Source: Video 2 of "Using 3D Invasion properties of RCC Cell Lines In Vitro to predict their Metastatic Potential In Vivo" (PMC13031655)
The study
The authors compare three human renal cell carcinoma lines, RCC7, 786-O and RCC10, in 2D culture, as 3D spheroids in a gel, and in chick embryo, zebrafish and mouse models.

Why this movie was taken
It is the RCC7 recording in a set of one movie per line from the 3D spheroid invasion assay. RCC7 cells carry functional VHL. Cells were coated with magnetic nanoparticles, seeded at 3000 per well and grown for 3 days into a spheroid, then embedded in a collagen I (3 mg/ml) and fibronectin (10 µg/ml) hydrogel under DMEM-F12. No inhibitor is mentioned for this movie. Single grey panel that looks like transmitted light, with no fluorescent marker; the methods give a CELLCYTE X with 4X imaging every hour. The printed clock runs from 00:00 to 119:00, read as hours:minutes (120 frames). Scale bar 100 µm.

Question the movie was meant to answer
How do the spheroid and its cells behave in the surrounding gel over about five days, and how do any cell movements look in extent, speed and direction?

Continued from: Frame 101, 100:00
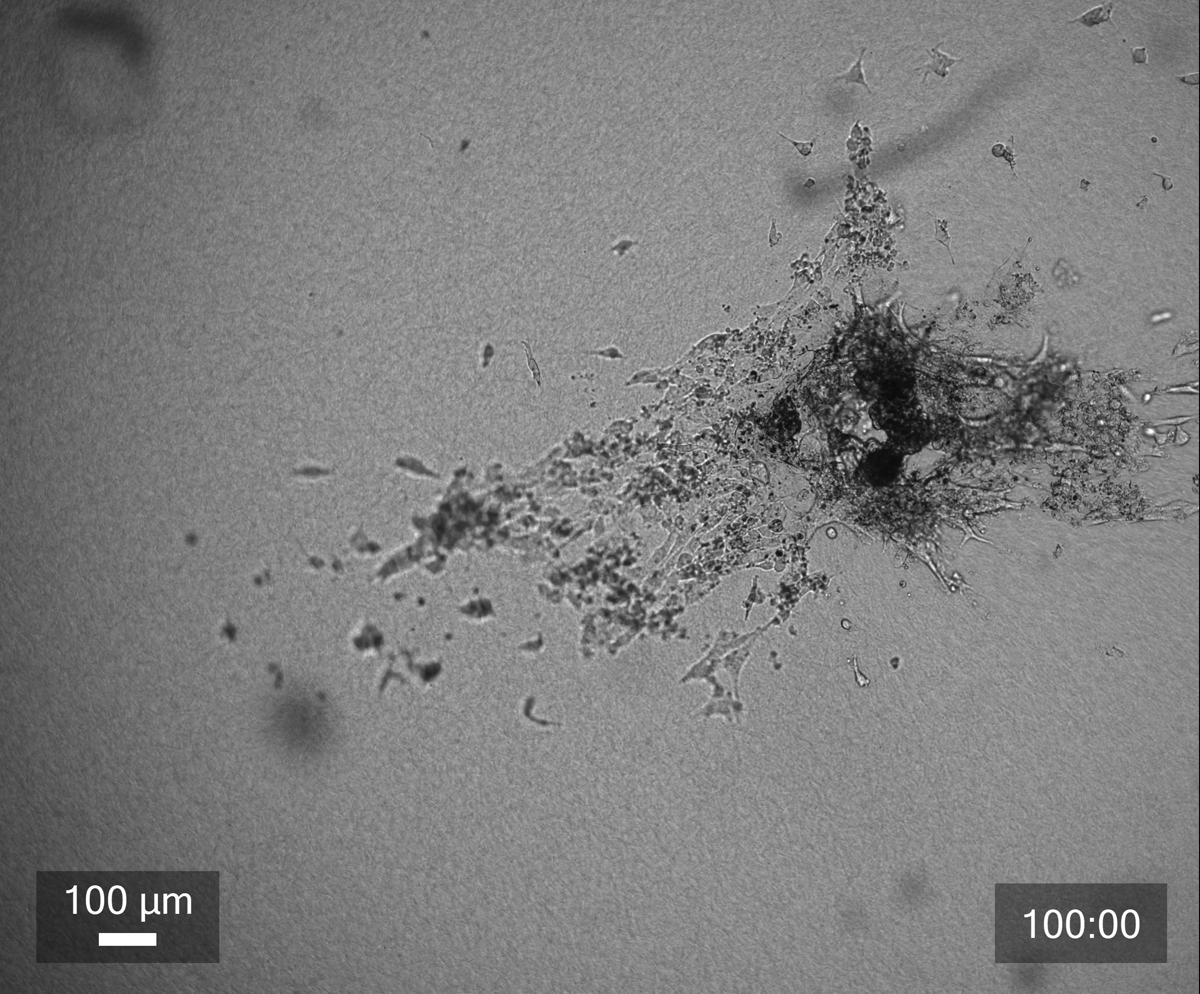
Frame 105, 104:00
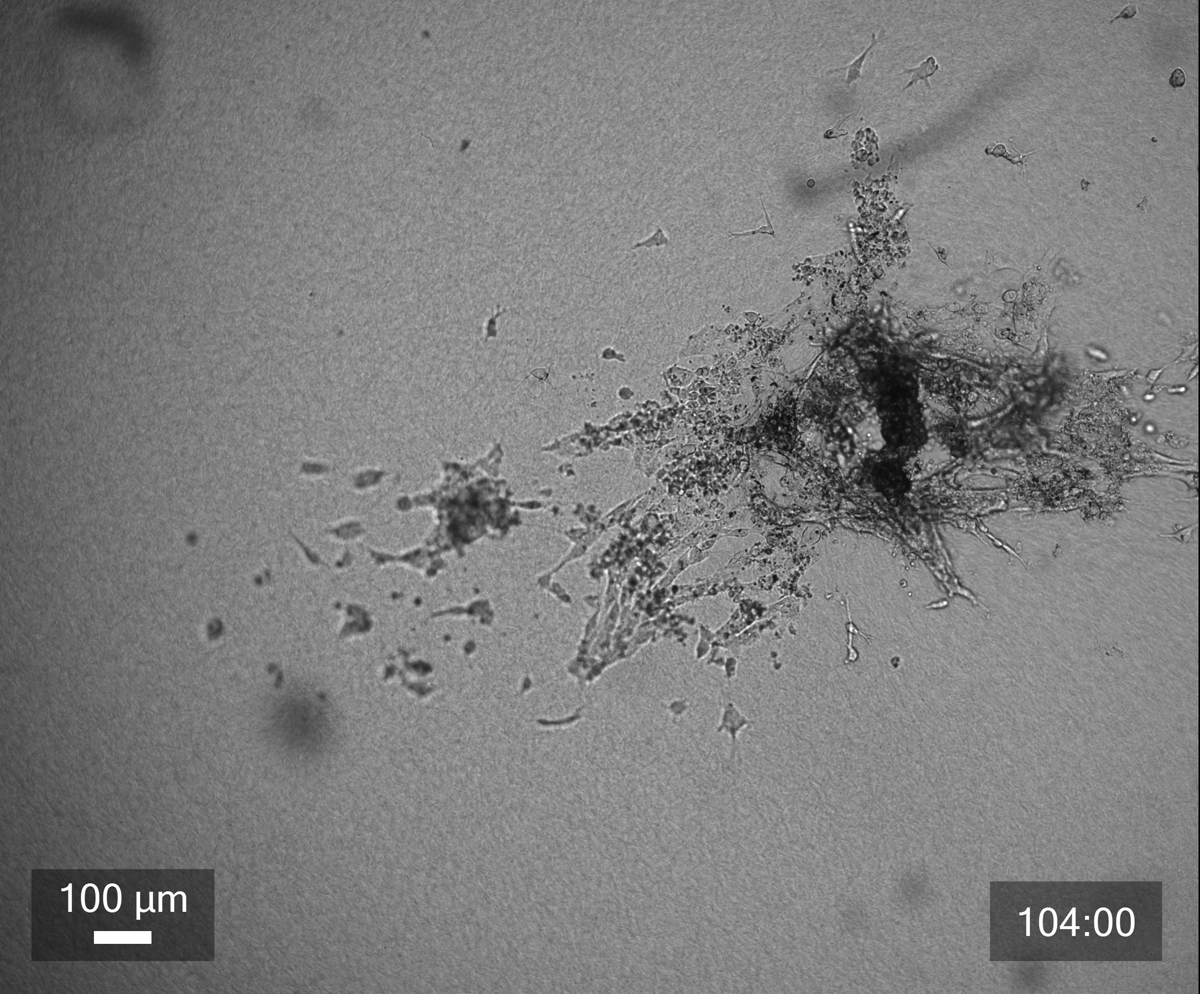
The RCC7 sheet sheds a whole multicellular cluster. The upper-arm knot hangs on by two thin cords at 102:00 and by one fine process to the lower arm at 103:00, then stands free by 104:00. It stays compact while protrusions radiate around it, so its cells hold on to each other as the bridges fail, probably under opposing pulls. Its earlier outward surge stops. One single cell beside it crawls about 80 µm outward, near 20 µm/h, whereas the farthest leaders barely advance. The outermost one, small and rounded, has stayed within about 5 µm of one place since about 94:00, so it has probably stopped crawling and may be dying.

Behind, the upper arm tapers into a cord, and the lower arm reverses its retreat: packed, rounded cells give way to parallel, elongated ones, reaching some 30 µm farther out by 104:00. The tethered group below stretches until about 102:00–103:00, then loses its tip cell and draws back.

Beneath the core, granular material resolves into bundled strands extending about 40–70 µm, so outgrowth continues. The lower smooth arc there straightens and merges with slender, straight processes, so it is probably a tensed cell edge.

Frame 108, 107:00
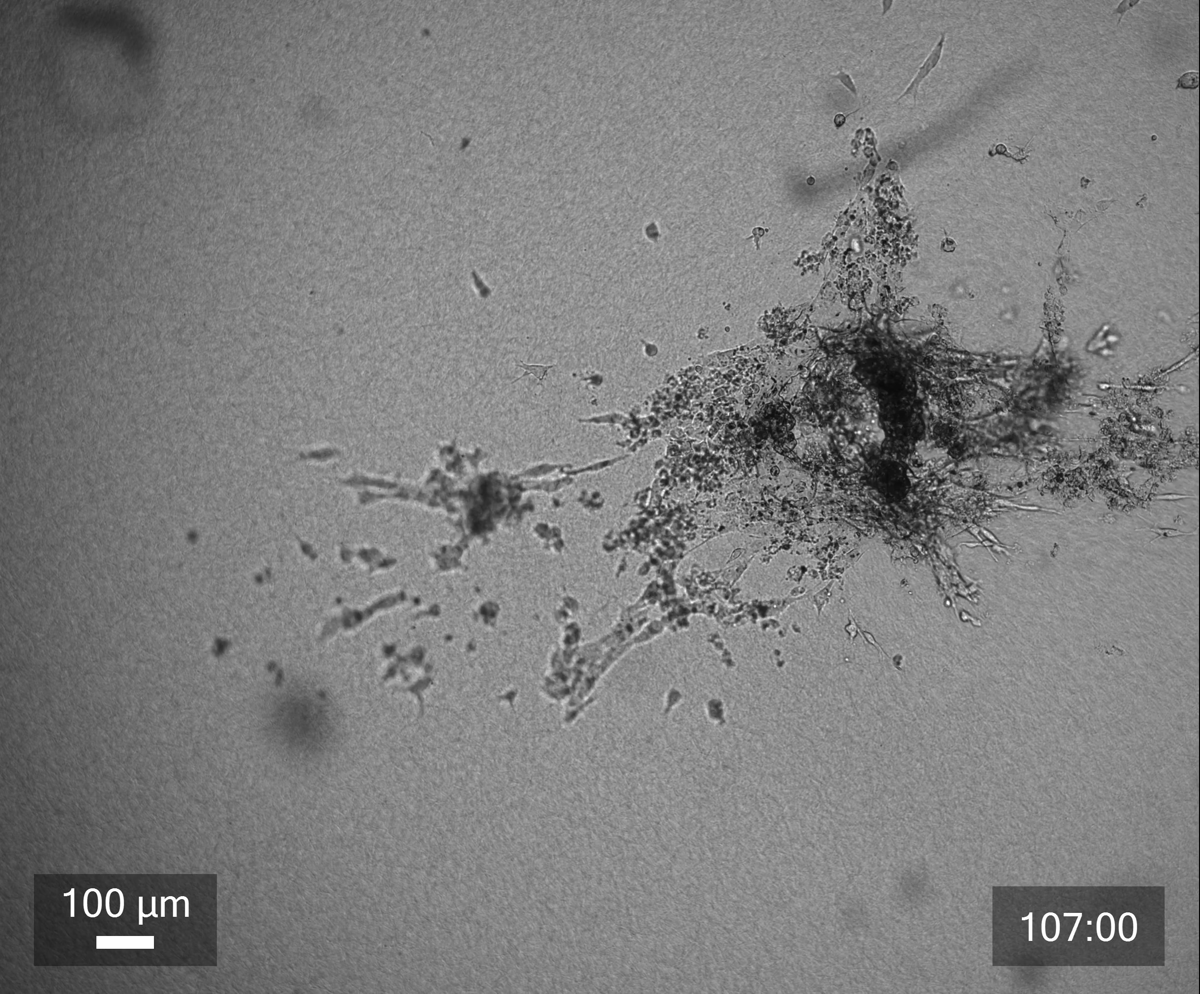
The RCC7 cluster that broke free at 104:00 reconnects with the sheet, so that separation was reversible too. It stays compact until 105:00, sends chains of elongated cells outward by 106:00, and by 107:00 a slender bridge spans the gap. Cells probably crawled in from both sides and renewed contacts. The farthest leaders gain no clear ground.

The sheet's upper arm meanwhile draws back roughly 60 µm, mostly after 105:00, into packed, rounded cells. The lower arm splits: its inner part packs together, while the outer part joins the neighbouring group as one taut strand, lengthening some 30–40 µm and apparently meeting a free cell at its tip. Traction probably gathers cells into cords, leaving an opening beside the strand.

The clearing beneath the core fills with granular cells from 105:00 and its round outline is lost, favouring a gap framed by cells over a bubble; part of the smooth lower edge is still visible at 107:00. The strand below loses its forked tip and releases a cell. Several free spindle cells above round up by 107:00, through retraction or before division.

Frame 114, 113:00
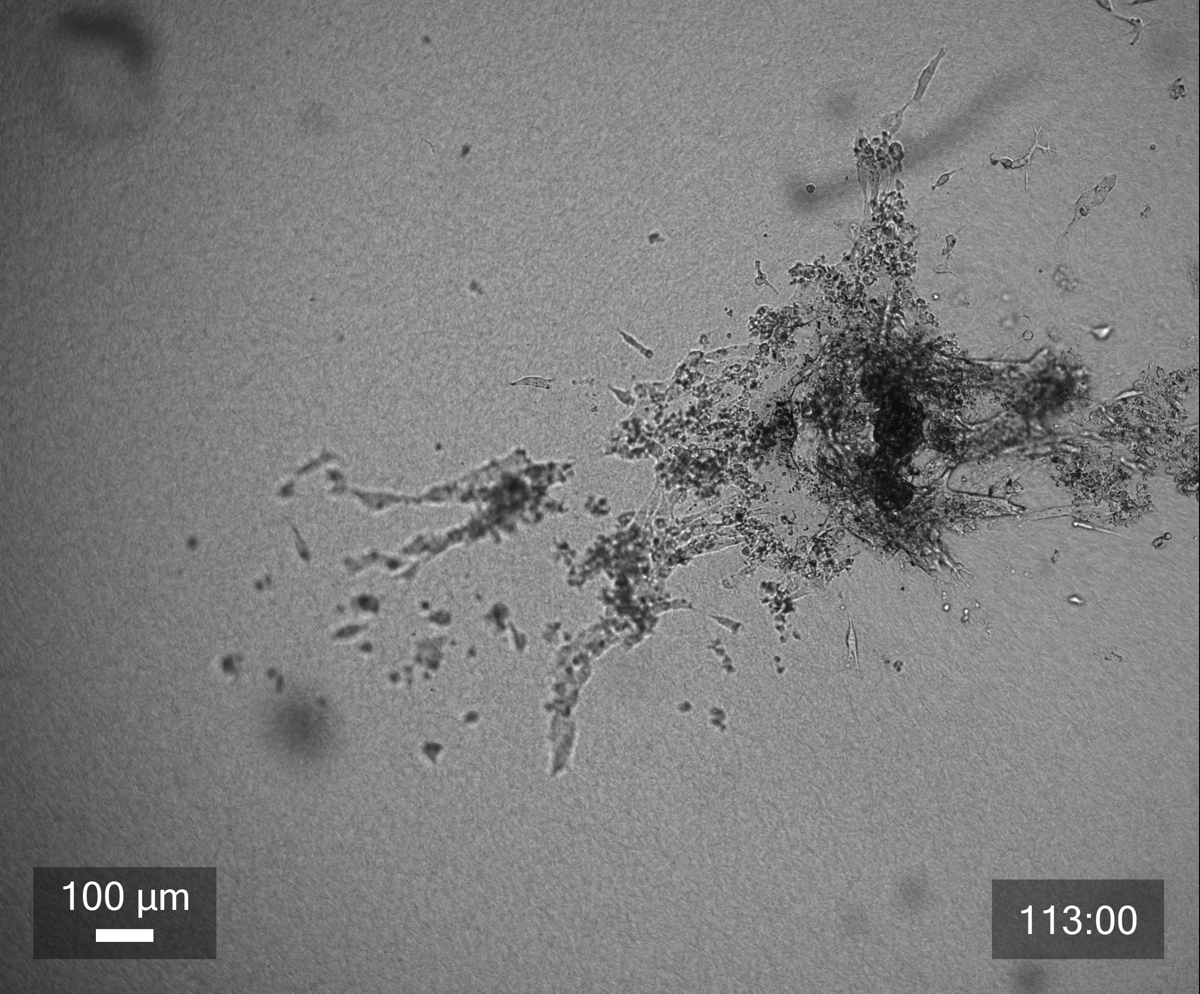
The RCC7 sheet and its detached cluster part again, so the bridge of 107:00 lasted about an hour. By 108:00 the cluster's inward process ends free; it is drawn in by 111:00, and the compact body settles roughly 40 µm closer to the core even as chains extend outward, the lower from about 110:00 and the upper by 113:00. Cells at both ends probably pull against each other, so the cluster reshapes without much net advance, and the farthest leaders again gain nothing.

The sheet's upper arm withdraws about 50 µm, while the lower strand narrows into a cord and gains some 70 µm, mostly after 111:00 at around 30 µm/h. Its inner branch breaks by 111:00, leaving a clump on the sheet's underside. On the right flank, the granular sheet has parted by 109:00 into two lumpy islands with elongated cells crossing between them, through contraction of its cells, death or both.

Beneath the core, the strand shortens abruptly between 112:00 and 113:00, leaving small rounded bodies; sudden loss of grip is likely, though focus may contribute. Above, one free cell rounds up at 107:00 and is a long spindle again by 109:00, so retraction explains its rounding. Another, also rounded at 107:00, stays put and shrinks through 113:00, so it may be dying.

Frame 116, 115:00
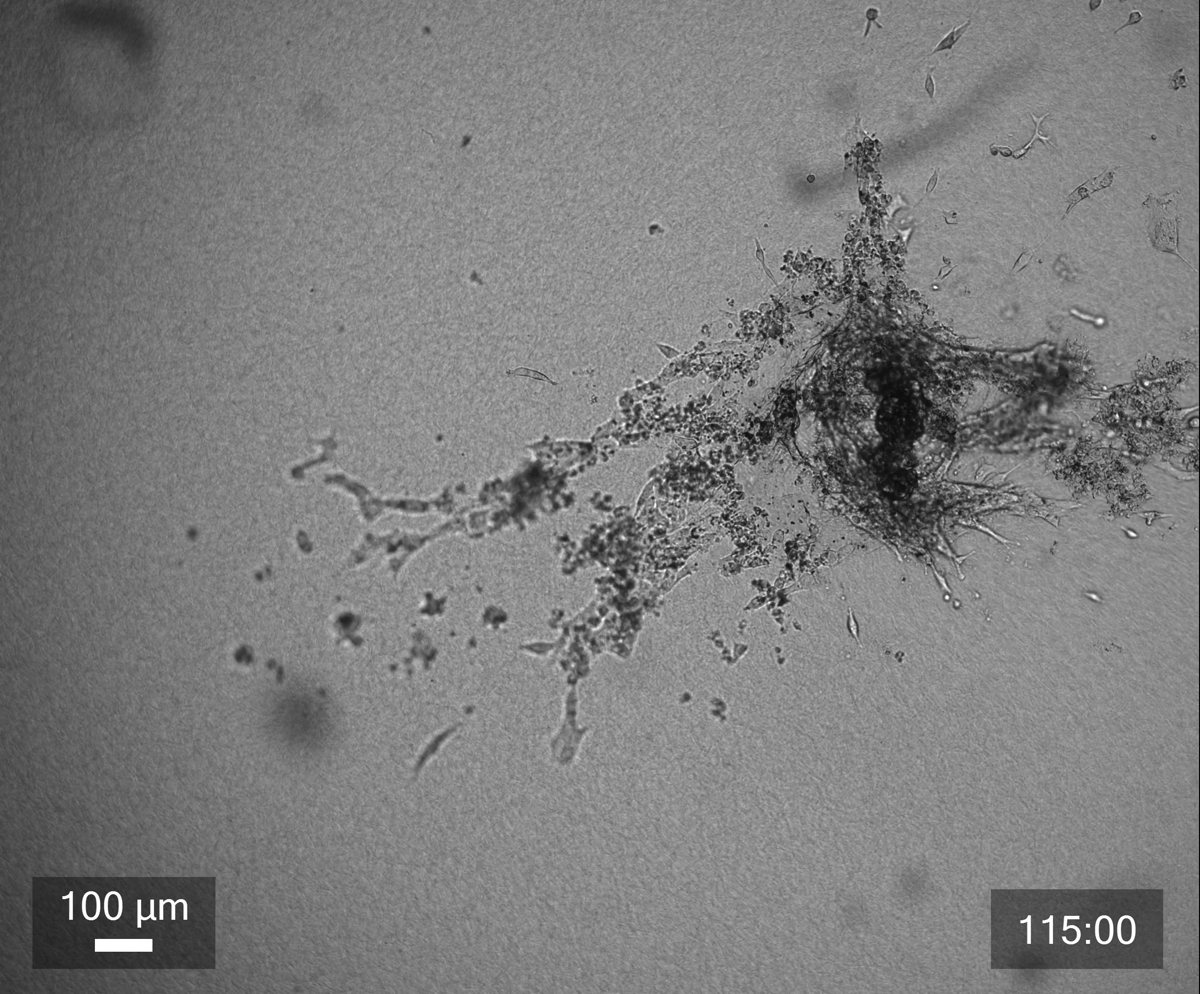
The RCC7 sheet rebuilds its connection to the detached cluster, so this link keeps breaking and re-forming. The upper arm, withdrawing at 113:00, reverses: a thin contact spans the gap by 114:00 and a continuous cord by 115:00. The cluster body moves roughly 30 µm inward, so both sides probably contribute traction. Its farthest chain cells separate, but the front does not advance.

The lower strand stops lengthening. Its body packs into rounded cells while a spread tip cell holds its place on a narrow tether, probably because it keeps its grip as followers contract. A nearby rounded cell re-elongates into a long spindle. The upper strand sheds its leader by 115:00, which travels about 60 µm, near 30 µm/h.

Beneath the core, processes regrow about 50 µm, reaching the small bodies left earlier, so the retraction was reversible. Elongated cells line the core's edge more clearly while the granular fan beside it thins, suggesting tension along the edge, although focus may contribute.

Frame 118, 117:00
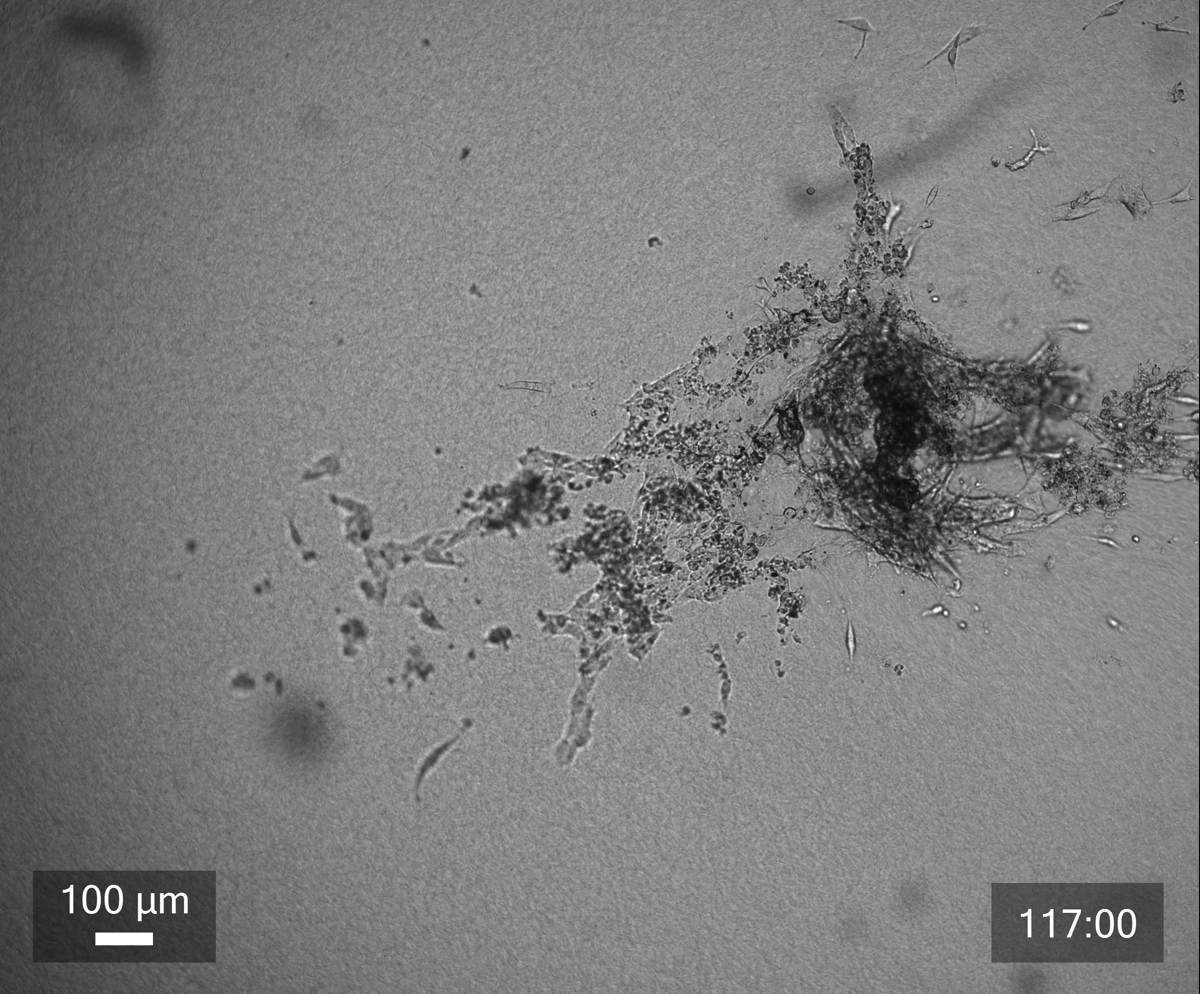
The RCC7 cells keep rearranging contacts without clear advance at the far front, and the sheet's link to its detached cluster still holds, at least narrowly. By 116:00 the cluster's upper chain loses its connection to the body and its outer cells touch the lower chain instead; by 117:00 they largely separate. Leaders are probably swapping partners as grips fail and re-form.

In the lower strand, elongated cells now fill the narrow tether while the tip falls back about 20 µm, so followers catch up rather than only contract, as I suggested at 115:00. Small rounded bodies below the fan line up into a beaded chain by 117:00, so at least some are probably living.

The upper strand regrows about 40 µm behind a new elongated leader. Beneath the core, the regrown processes withdraw by about 35 µm, mostly by 116:00, again leaving small bodies; those outgrowths therefore remain unstable. A broad, flattened free cell at the upper right narrows into a branched shape near its neighbours.

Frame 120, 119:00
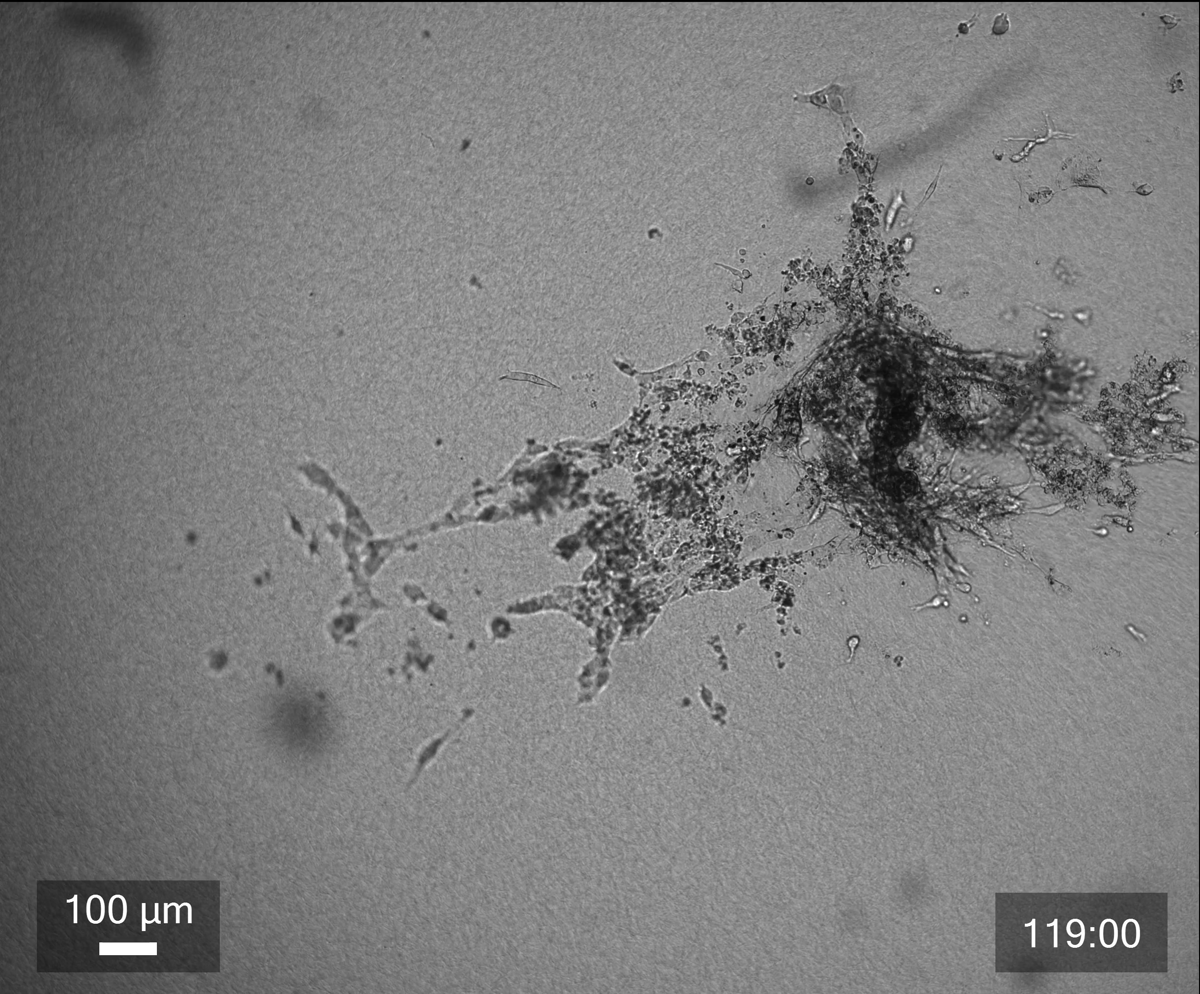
The RCC7 leaders end the recording rejoined to the sheet. The scattered upper cells line up by 118:00 and form one branched chain by 119:00, tied to the cluster by a thinning, straight cord. The cluster moves about 40 µm inward as this cord tightens, so cells at both ends probably pull against each other. One small rounded cell at the far front gains about 40 µm, mostly after 118:00, so it is probably alive.

The lower strand retracts about 100 µm, mostly after 118:00, while a side branch grows some 50 µm toward a rounded cell. The sheet's smooth upper edge, intact at 118:00, breaks up as elongated cells pull out. The upper leader spreads and turns sideways on a narrow neck. Several free spindle and flattened cells become compact, through retraction or before division.

After five days, invasion remains active, but recent movement mostly rearranges contacts rather than extending the front.

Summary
RCC7 cells began as a cohesive aggregate about 280 µm across, with no protrusions into the gel (00:00). Protrusions were first seen at 04:00. By 23:00, strands and single spindle cells left most of the rim. The gel itself was drawn toward the aggregate, by about 5 µm at 08:00, 15–20 µm close to it by 23:00 and around 30 µm by late stages, so the cells pull on the matrix; no molecule was imaged, but integrin-based crawling with actomyosin traction fits. From about 30:00, invasion concentrated on two opposite flanks. The lower-left sheet reached about 600 µm from the core by 53:00, and its leaders broke free by 67:00 and reached about 1.1 mm by 77:00. The front then nearly stopped, while cells behind it advanced, retreated, separated and rejoined. A multicellular cluster detached by 104:00, reconnected and parted several times, and ended linked to the sheet (119:00). An upper strand repeatedly grew and shed its leaders, and the right-flank sheet turned granular and gathered into islands. Meanwhile the dense core shrank and opened, probably through cell departure and tension, with death possible. Rounded doublets followed by two cells (40:00–57:00) show that free cells probably divide, so spread combines migration and some proliferation.

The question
The movie answers the question partly. RCC7 cells clearly invade collectively and singly: compare 00:00, 53:00, 84:00 and 119:00. The visible front extends about 1.1 mm from the core. Advance comes in bursts, typically 10–35 µm/h with peaks near 50 µm/h, then little net gain after 77:00. Direction is uneven, favouring the lower-left and right flanks, with a later upper strand; individual movement is often two-way (84:00, 107:00, 119:00). Gel contraction accompanies invasion: around the RCC10 spheroid of the same set, which barely invades in its first day, the gel moves only about 1 µm by 23:00. Right-flank extent is unknown because cells leave the field. Hourly single-plane images cannot give true 3D speeds, separate gel invasion from crawling on a surface, or separate death from focus change. One spheroid cannot represent the line, since another untreated RCC7 spheroid in the study shows strands only around 24:00, nor can it test VHL's role.

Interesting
1. The detached cluster repeatedly reconnects with the sheet (104:00–119:00). RCC7 cells may keep cell-cell adhesions competent while invading, making collective and single modes interchangeable. Confidence in reconnection is high, in mechanism low. Test: image labelled cadherins and nuclei every few minutes, with cadherin blockade.

2. The far front plateaus after 77:00 while cells behind it remain motile. The outermost cell rounds up and hardly moves after about 94:00, so arrest or death of leaders may contribute, besides weak directional bias, rear traction, matrix limits or spent medium. Confidence is high for the plateau at this flank, low for its cause. Test: track nuclei over a wider field with a viability dye, and refresh the medium.

3. Invasion favours opposite flanks, and gel contraction is uneven: by 38:00 fibres right of the core had moved in by about 30 µm, but those around the lower-left sheet's path by only about 5 µm. The strands may pull on fibres while that flat, granular sheet crawls on a firm surface. Confidence is high that the gel contracts, moderate for the unevenness, which is measured against distant gel on the left, and low for guidance. Test: confocal reflection of collagen with z-stacks and embedded beads, spheroids centred away from surfaces, many replicates, and contractility inhibitors.

